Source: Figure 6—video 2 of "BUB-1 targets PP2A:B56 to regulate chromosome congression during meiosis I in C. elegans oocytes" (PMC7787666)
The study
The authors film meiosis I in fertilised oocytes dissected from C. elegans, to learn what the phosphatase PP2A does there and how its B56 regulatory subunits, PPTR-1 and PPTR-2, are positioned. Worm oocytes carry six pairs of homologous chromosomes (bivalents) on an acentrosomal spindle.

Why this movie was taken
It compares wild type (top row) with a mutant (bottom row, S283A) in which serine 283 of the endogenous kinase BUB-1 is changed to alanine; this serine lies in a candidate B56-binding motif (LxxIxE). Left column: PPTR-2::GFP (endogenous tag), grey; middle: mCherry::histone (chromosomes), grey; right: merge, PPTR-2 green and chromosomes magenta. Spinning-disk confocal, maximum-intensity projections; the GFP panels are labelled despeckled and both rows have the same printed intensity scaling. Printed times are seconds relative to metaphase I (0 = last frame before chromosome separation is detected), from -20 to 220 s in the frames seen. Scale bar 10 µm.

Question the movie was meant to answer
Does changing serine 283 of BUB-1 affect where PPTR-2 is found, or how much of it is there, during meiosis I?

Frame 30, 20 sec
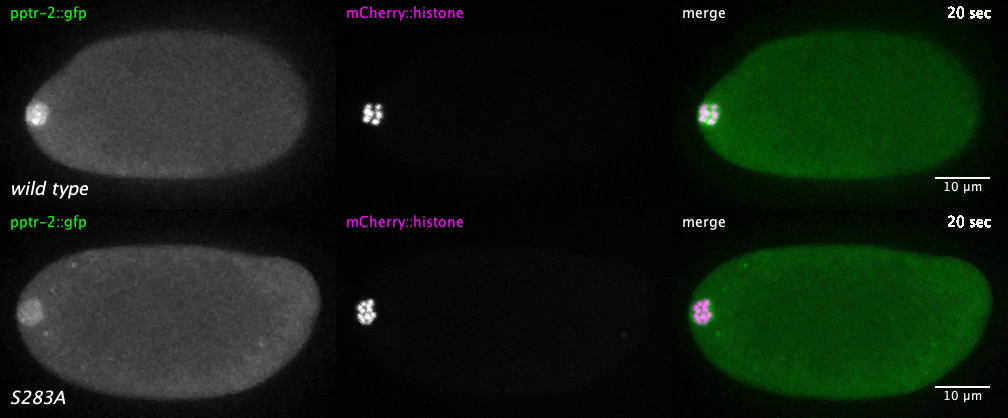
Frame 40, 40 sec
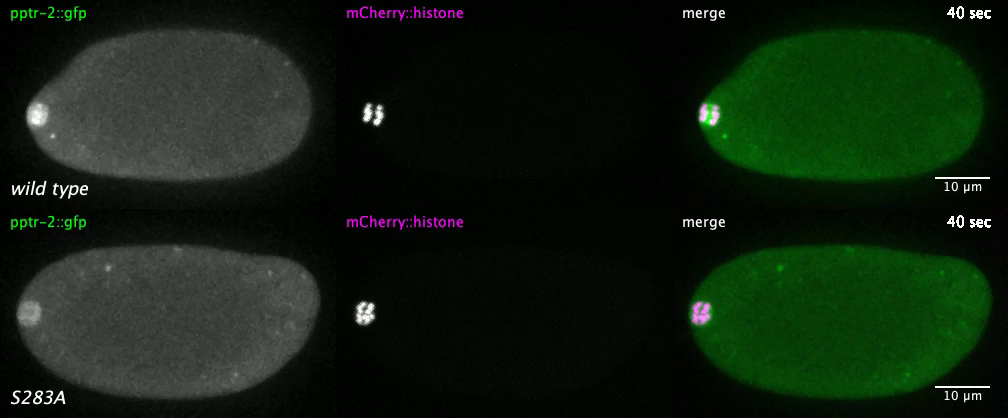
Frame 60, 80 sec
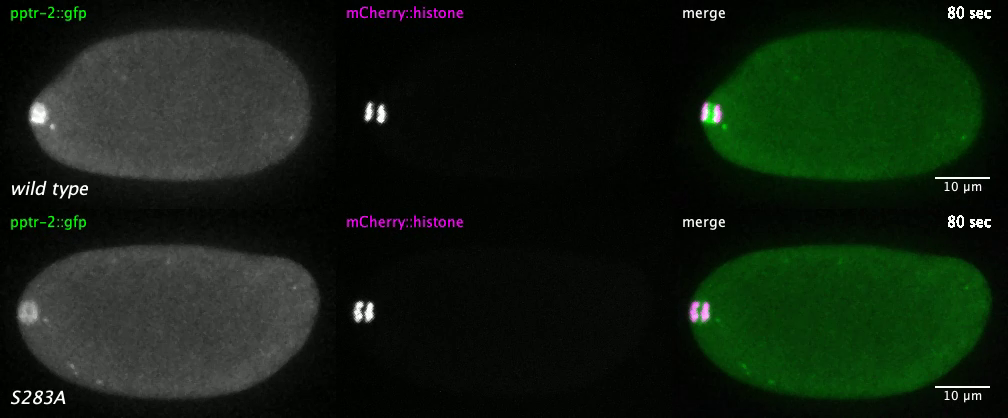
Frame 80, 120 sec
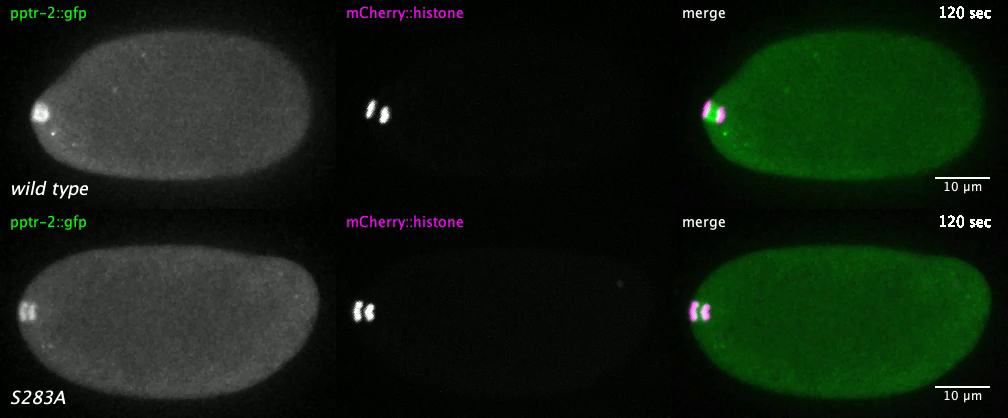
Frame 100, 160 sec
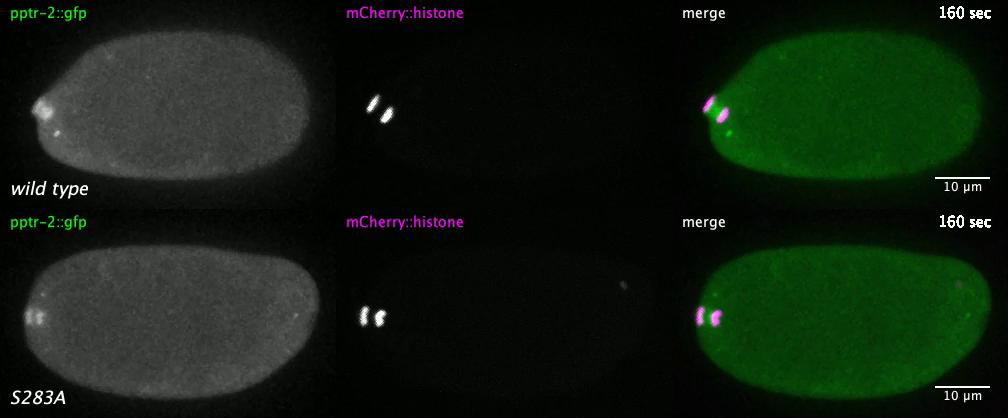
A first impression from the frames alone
PPTR-2 gathers onto anaphase chromosomes by a later route that does not need BUB-1 serine 283. Seen: S283A PPTR-2 is an almost even haze at metaphase, resolves into two bands over the chromosome sets by 80-120 s, and fades after about 140 s. Wild-type chromosome signal declines meanwhile, so the two become similar there. The spindle-region total stays nearly steady (notes), which suggests redistribution more than net import. Inference: a second dock may become available or exposed in anaphase, for example another B56 partner on chromosomes or the rest of BUB-1. Compaction of the spindle region alone could concentrate signal, but would not by itself produce two bands with a dimmer gap.

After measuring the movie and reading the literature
Phosphatase subunit reaches anaphase chromosomes without its usual motif
In one worm egg whose BUB-1 cannot be modified at serine 283, the phosphatase subunit PPTR-2 is a weak, even haze at metaphase but later forms two bands at the separating chromosomes; the source paper already reports a pool of this kind and links it to the BUB-1 kinase domain.

PP2A carrying the B56 subunit PPTR-2 sits between homologues at metaphase and, in wild type, is found on both central spindle and chromosomes in anaphase (Fig 2C). Are the two PPTR-2 bands in the S283A oocyte real, and do they reveal a second dock?

What is untested comes first. There is one S283A oocyte with PPTR-2, no inert GFP, and no S283A plus kinase-domain mutant.

The bands are seen. In this oocyte the chromosome region exceeds the midzone by 2.4 grey levels at 0 s, 17.0 at 80 s and 31.4 at 120 s, with 11 of 11 lanes positive at 80-120 s; they survive a change of sampling position, but not at 140 s. Chromosome-mask signal rises from 46.5 to 71.2 and falls to 24.9 by 180 s, meeting the declining wild type at about 120 s. The spindle haze shrinks by 36%, enough to explain the average rise. Only the pattern calls for a dock.

Other oocytes test that. Bands form in 3 of 3 PPTR-2 oocytes with a broken LxxIxE motif. They are absent in 1 of 1 that also lacks an intact BUB-1 kinase domain, although its haze shrinks too, and in 1 of 1 bub-1(RNAi). The kinase-domain mutant alone shows a bright midzone (-66.0 at 80 s). Compaction alone and a BUB-1-independent partner are therefore poor explanations; the rest of BUB-1, one of the reader's suggestions, fits.

Several measurements do not help. Chromosome signal in one L282A,V285A oocyte barely rises (74.6 to 83.8), and in the other the bands are weak at 100 s (5.9). The scaffold PAA-1 in S283A is midzone-weighted at 60-120 s, 0 of 11 lanes positive, so whole PP2A on these bands is not shown; PPTR-1, also midzone in S283A, may mask it. S283A signal already correlates with histone at 0 s, so 'later' docking cannot be told from unmasking.

The paper got there first. A Results heading assigns anaphase chromosomal PPTR-2 to the BUB-1 kinase domain, and the Discussion calls it BUB-1 dependent but motif independent. Fig 6C shows this oocyte's bands, Fig 4G the retained pool, Fig 7C the twin peaks and their loss in the double mutant. Searches found no other paper with the result; a later study notes a possible B56 motif in CENP-C and leaves it for follow-up.

The observation stands, the main interpretation is published, and the timing claim remains untested.

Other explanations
1. Compaction alone. For: -36% footprint against +53% intensity. Against: predicts no central dip; in 1 of 1 double mutant the footprint shrank (22.2 to 17.6 µm²) without a rise (25.3 to 21.2) or bands. About 6% as sole cause; very likely contributes to brightness.

2. A chromosome partner independent of BUB-1. Against: bands missing in 1 of 1 bub-1(RNAi) and 1 of 1 double mutant. About 4%. A partner held there through the kinase domain remains open; MDF-1 is lost in that mutant.

3. A constant chromosome pool unmasked as other signal leaves. For: the pool exists in wild type (Fig 2C), histone correlation is already 0.74 at 0 s. Against: bands absent at 0 s in 3 of 3 broken-motif oocytes. Not excluded; bears on timing, not on kinase-domain dependence.

4. Bleed-through, channel shift or clipping. Against: saturated histone gives no bands in the double mutant or in PPTR-1 S283A; both bands shift inward rather than sideways; S283A GFP is not clipped. Under 2%.

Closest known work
PMC7787666 (source; opened): same finding and explanation. It demonstrates the dependence with L282A,V285A, K718R,D847N and both together rather than with S283A. Left as new: only the S283A time course and the inward offset of the bands, in one oocyte.
PMC10156168 (opened by keyword): BUB-1 and CENP-C recruit PLK-1 in the same oocytes; notes a possible LxxIxE motif in CENP-C (203-208), with PP2A/B56 cross-talk left as future work.
PMC6398977 (abstract only): human B56 isoforms use different docks, Sgo2 or BubR1/LxxIxE; same kind of idea, different docks and cells.
PMC6679583 (abstract only): BUB-1 and CLS-2 redistribute in oocyte anaphase under SUMO control; no B56 in the abstract.
PMC10155811 (abstract only): human Bub1/BubR1 engineering; different question.

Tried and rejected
The first mask script lost one chromosome set late in wild type and was replaced. Totals with unclipped background went negative at the cell edge and were dropped. Automated bub-1(RNAi) profiles failed on bridged chromosomes and used a guessed time step, so that control is by eye. Sampling position was varied because the original choice favoured inner bands: bands at 80-120 s survive in S283A, 140 s does not. Late positive values for PAA-1 in S283A (200 s onward) occur when mask signal is near zero and were not used. Bleed-through, shift and clipping were rejected for S283A.

